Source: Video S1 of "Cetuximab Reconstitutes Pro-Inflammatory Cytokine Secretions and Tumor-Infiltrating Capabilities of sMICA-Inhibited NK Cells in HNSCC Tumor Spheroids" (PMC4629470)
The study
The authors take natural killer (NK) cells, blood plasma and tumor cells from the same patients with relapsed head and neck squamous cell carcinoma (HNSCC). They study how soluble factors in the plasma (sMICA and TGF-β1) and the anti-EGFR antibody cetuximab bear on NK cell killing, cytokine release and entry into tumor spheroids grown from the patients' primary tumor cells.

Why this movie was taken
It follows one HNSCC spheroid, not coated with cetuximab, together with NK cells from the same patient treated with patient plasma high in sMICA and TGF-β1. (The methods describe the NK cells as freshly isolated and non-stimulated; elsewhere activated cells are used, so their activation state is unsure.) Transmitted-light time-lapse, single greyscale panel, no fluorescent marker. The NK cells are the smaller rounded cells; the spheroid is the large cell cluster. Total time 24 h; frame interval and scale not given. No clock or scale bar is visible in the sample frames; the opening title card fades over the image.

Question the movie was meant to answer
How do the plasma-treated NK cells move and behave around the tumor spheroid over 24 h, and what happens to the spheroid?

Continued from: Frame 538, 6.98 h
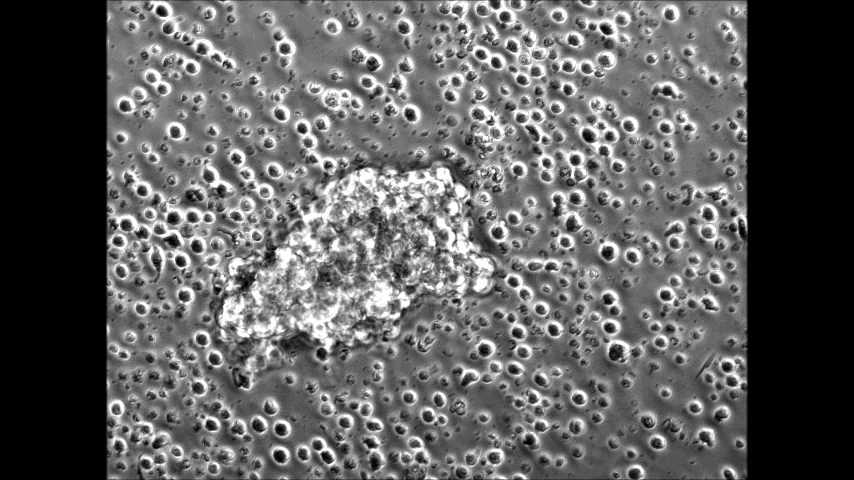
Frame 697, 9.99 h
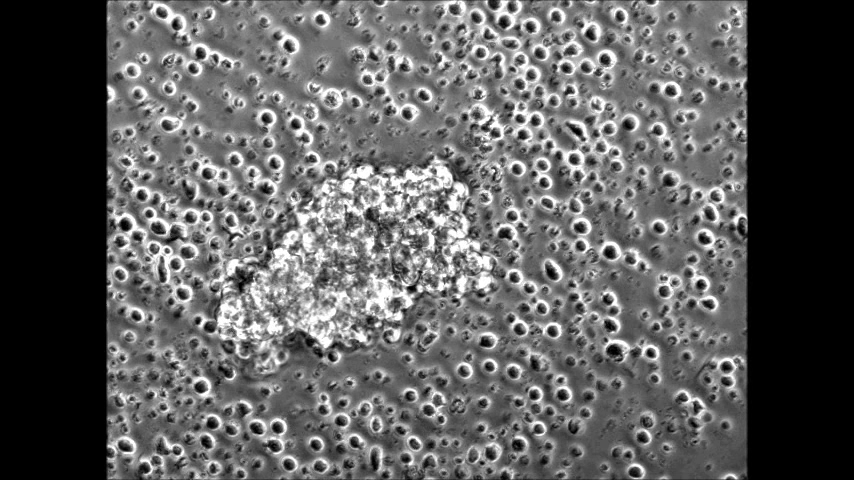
The NK cell that crawled to the tumor stays attached at the lower corner of the tapered end. Within half an hour it loses its bright rim and angular outline and beds down among the corner cells as a dark, granular body, still there at 9 h and smaller by 10 h. That fits flattening onto the tumor; burrowing under it or dying there would look alike. Just beside it, a cell of the corner becomes bright and swollen-looking from about 7.6 h, with a divided dark centre near 8.3 h, then pales after 9 h. Damage after NK contact is one possibility; rounding for division or lifting off are others. One of the two round NK cells next to the corner also tucks against the border by about 9.5 h.

Elsewhere the NK cells cycle between round and polarised shapes without approaching. In the cluster facing the tapered end, the tailed spindle kinks, retracts its tail, becomes oval and elongates again in almost the same place. A round cell farther out becomes teardrop-shaped, then oval, without travelling.

The large ragged cell far from the tumor is mostly compact and dark again, so it was probably not dying. The swollen cell above the spheroid stays unchanged. Tumor cells look rounder and more distinct, the mass does not shrink, and NK entry into its body is not seen.

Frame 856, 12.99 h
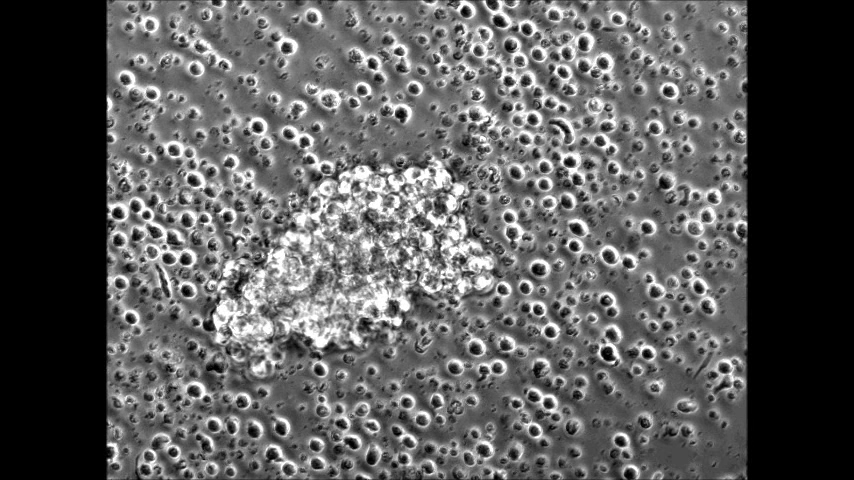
Some plasma-treated NK cells still have the machinery to crawl, but they use it slowly and without entering the tumor. In the loose field above the cluster off the tapered end, an oval cell forms a teardrop tail that swings around, rounds up, then forms a tail again and shifts about one and a half cell widths over the three hours, mostly in the second half. It runs up against a smaller cell and stops. Most other cells move about a quarter of a width, and those near the tumor as a group neither gain nor lose distance. The spindle in the cluster lengthens and thins, then holds that form among its neighbours, and a cell beyond the blunt end bends into a low-contrast crescent.

A round cell pressed against the tapered end loses its bright rim and darkens. It may be flattening onto the tumor or dying; outline cannot decide. The large cell off the blunt end also turns granular without touching the border. The swollen cell above the spheroid remains unchanged, strengthening the case that it is dead.

Surface tumor cells look more individually rounded, probably through looser adhesion or stress, but the mass does not shrink. Neither entry nor killing is clear.

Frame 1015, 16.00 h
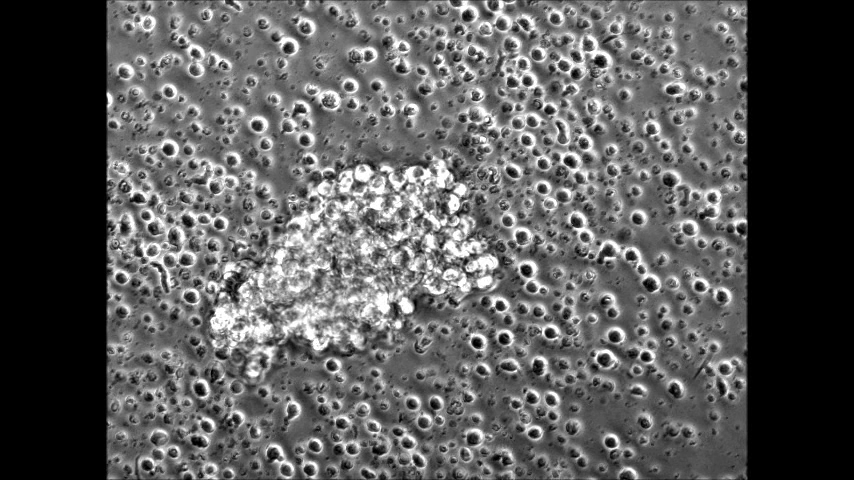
Some plasma-treated NK cells are still active, but they draw together with one another rather than into the tumor, and more of them now look unhealthy. In the loose field that also holds the crescent-shaped cell, several neighbours close their gaps and end as a short, nearly continuous string. Most of this happens in the last hour, while most cells around them barely move. Weak crawling and NK–NK adhesion could do this, though drift of poorly attached cells is possible.

A large round cell in that string keeps its form for two hours, then becomes angular and lobed, which could be renewed cortical activity or early damage. Nearby, a dark, lobed cell turns into a pale, granular disc and stays that way for the last hour, probably through swelling or flattening; such changes have reversed before.

One large NK cell moves about half its width closer to the tumor, then stalls. The spheroid keeps its size, with rounded cells still along its border. I see no clear entry or killing.

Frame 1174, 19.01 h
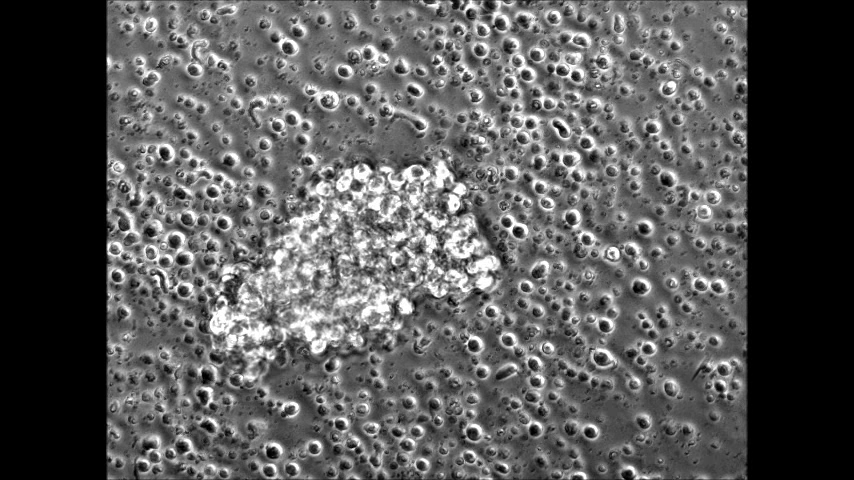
Some plasma-treated NK cells can still polarise late in the experiment, but this brings no visible advance into the tumor. Below the spheroid's blunt end, an oval cell stretches into a spindle within about an hour, then stays in place as a low-contrast body, probably spread on the dish. Above the upper flank, a cell with a rounded front and long tail is now evident, and bent cells are scattered farther out, so sustained polarity may be less rare than I suggested.

Facing the blunt end, a large round NK cell shifts about one width away from the tumor, turns oval and loses contrast after 17.5 h, through flattening or early damage.

The NK string loosens, so its contacts were weak or transient. Its lobed member pales, regains a round outline, then pales again and ends bright-rimmed; membrane stress or partial detachment could explain this, and death is not established. The swollen cell above the spheroid is still unchanged. The tumor keeps its size, without clear entry or killing.

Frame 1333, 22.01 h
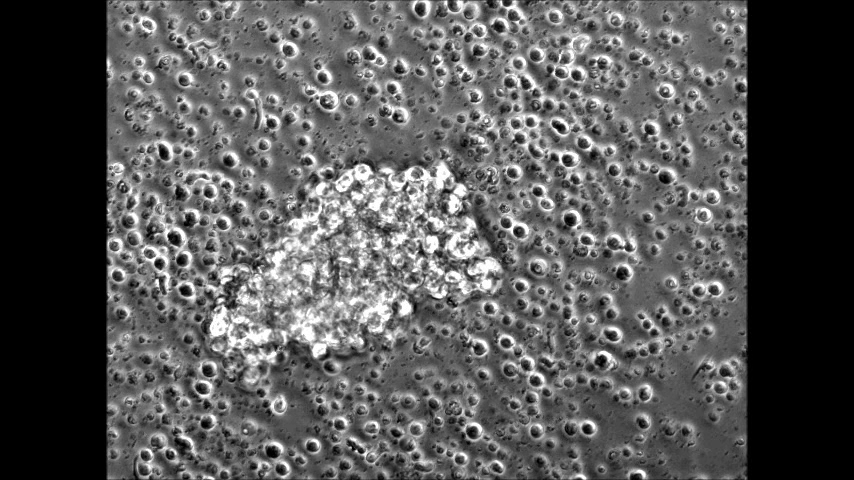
Some late-stage NK cells can still reshape and crawl, but this is usually brief and brings none visibly into the tumor. Below the blunt end, the low-contrast spindle draws into an oval within half an hour and is round by about 20 h, so it was probably a live cell spread on the dish, its rear and edges pulled in by myosin. A large round cell in the open field shifts slowly, about one and a half widths toward the spheroid, but remains well short of it.

The oval cell nearest the blunt end stretches into a bean, rounds up, then becomes a pale, granular disc from about 21.5 h. Flattening or membrane failure could explain this; only its persistence would tell.

In the NK string, the bright-rimmed member becomes compact and dark again and closes on its neighbour, which weakens my membrane-stress reading. The tailed cell just above the upper flank loses its tail by about 21 h, so its polarity was transient. Another, farther out above the tapered end, keeps a tail at least two cell widths long for the whole three hours without moving on, so polarity can also be stable and still bring no travel; its tail may be stuck to the dish. The spheroid keeps its rounded border cells, without clear entry or killing.

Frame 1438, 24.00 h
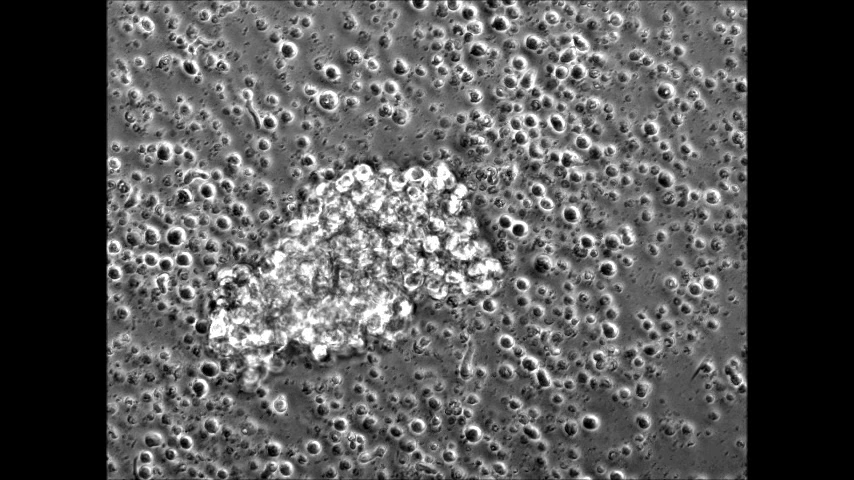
In the last two hours one NK cell probably dies on open ground well away from the tumor, while others can still polarise. In the field beyond the spheroid's blunt end, a large dark cell stretches, becomes bright and lobed by 22.7 h, breaks into pale and granular lobes by about 23.3 h and ends as faint remnants. That order suggests blebbing followed by membrane failure. Without tumor contact, poor survival is a likelier cause than attack on the spheroid; the plasma's part is unknown. The pale disc nearest the blunt end turns dark and granular without regaining its smooth bright rim, so damage now looks likelier than simple flattening.

Below that end, a rounded cell becomes lobed, then draws into a long, low-contrast spindle in about an hour, probably spreading through actin remodelling, with no advance. Most NK cells now barely move.

The spheroid keeps its rounded border cells and has not shrunk; its outline is slightly larger than in the first hours. Over 24 h these NK cells were first carried past it, then lived and moved locally. A few touched its edge and one crawled onto it, but they never gathered in a ring, clearly entered its body or visibly destroyed it; unlabelled images cannot exclude a few hidden events.

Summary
NK cells kill by crawling to a target, forming a contact and, if activating receptors such as NKG2D outweigh inhibition, releasing perforin and granzymes. In other work, TGF-β and shed NKG2D ligands such as sMICA lower NKG2D (PMC6873348, PMC5385630). In this movie the plasma-treated NK cells spent the first two hours landing and streaming together past both ends of a compact spheroid, about three cell widths off the blunt end in the first hour. Opposite sides moved the same way, so flow of the medium is the likely cause. The stream had faded by about 3 h. From then to 24 h most cells moved less than half a width in three hours, cycling between round and spindle forms, probably through actin and myosin. Two round cells reached the lower corner of the tapered end by 3.97 h, and one NK cell polarised, crawled there and attached between 5.6 and 7 h. A loose NK string formed near 16 h and had loosened by 19 h. Some cells turned granular, and one in the open field probably blebbed and lysed between 22.7 and 24 h. The spheroid did not shrink, but its border cells looked more individually rounded by 9.99 h and still did at 24 h.

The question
The movie answers partly. After the early drift the NK cells move locally and sporadically; a few touch the tumor's edge, and they neither form a ring nor visibly invade. Tracked cells near the spheroid show no net approach in any three-hour window after 4 h. The frames at 0.68, 6.98, 9.99 and 24.00 h show scattered NK cells, the rare corner contact and the persisting mass. The spheroid survives as a cohesive cluster with looser-looking surface cells and no clear killing; one corner cell that brightened beside the attached NK cell remains unexplained. In other work on HNSCC spheroids, high levels of shed NKG2D ligands likewise kept NK cells out and reduced killing (PMC5385630). Without labels, NK cells inside or isolated tumor-cell deaths could be missed. With no control plasma, cetuximab-coated or NK-free spheroid in this movie, it cannot show that sMICA or TGF-β1 caused the weak response.

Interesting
First, NK cells polarise repeatedly but rarely travel: the clustered spindle from 6.98 to 12.99 h and a tailed cell above the tapered end from about 18.7 to 24 h both stay in place. The cell that crawled to the corner shows the machinery can work. I am sure of the behaviour, unsure whether adhesion or guidance is missing. Tracking cells on ICAM-1-coated and plain surfaces, with control or patient plasma and a chemokine gradient, would separate these. The early stream could otherwise pass for migration; fixed NK cells or beads in the same well would test that.

Second, border tumor cells round up even where few NK cells touch them. Weaker cell–cell adhesion, stress or soluble factors could explain this; I am moderately sure of the rounding, though contrast also changes. NK-free spheroids with and without plasma, plus E-cadherin and caspase imaging, would test it.

Third, small dark bodies between NK cells increase by more than half, mostly between about 3 and 6 h, and remain at 24 h. They could be fragments of dying NK cells, platelets or plasma precipitate. I am fairly sure they increase, unsure what they are. Annexin V and CD41 staining, with a plasma-only well, would tell.

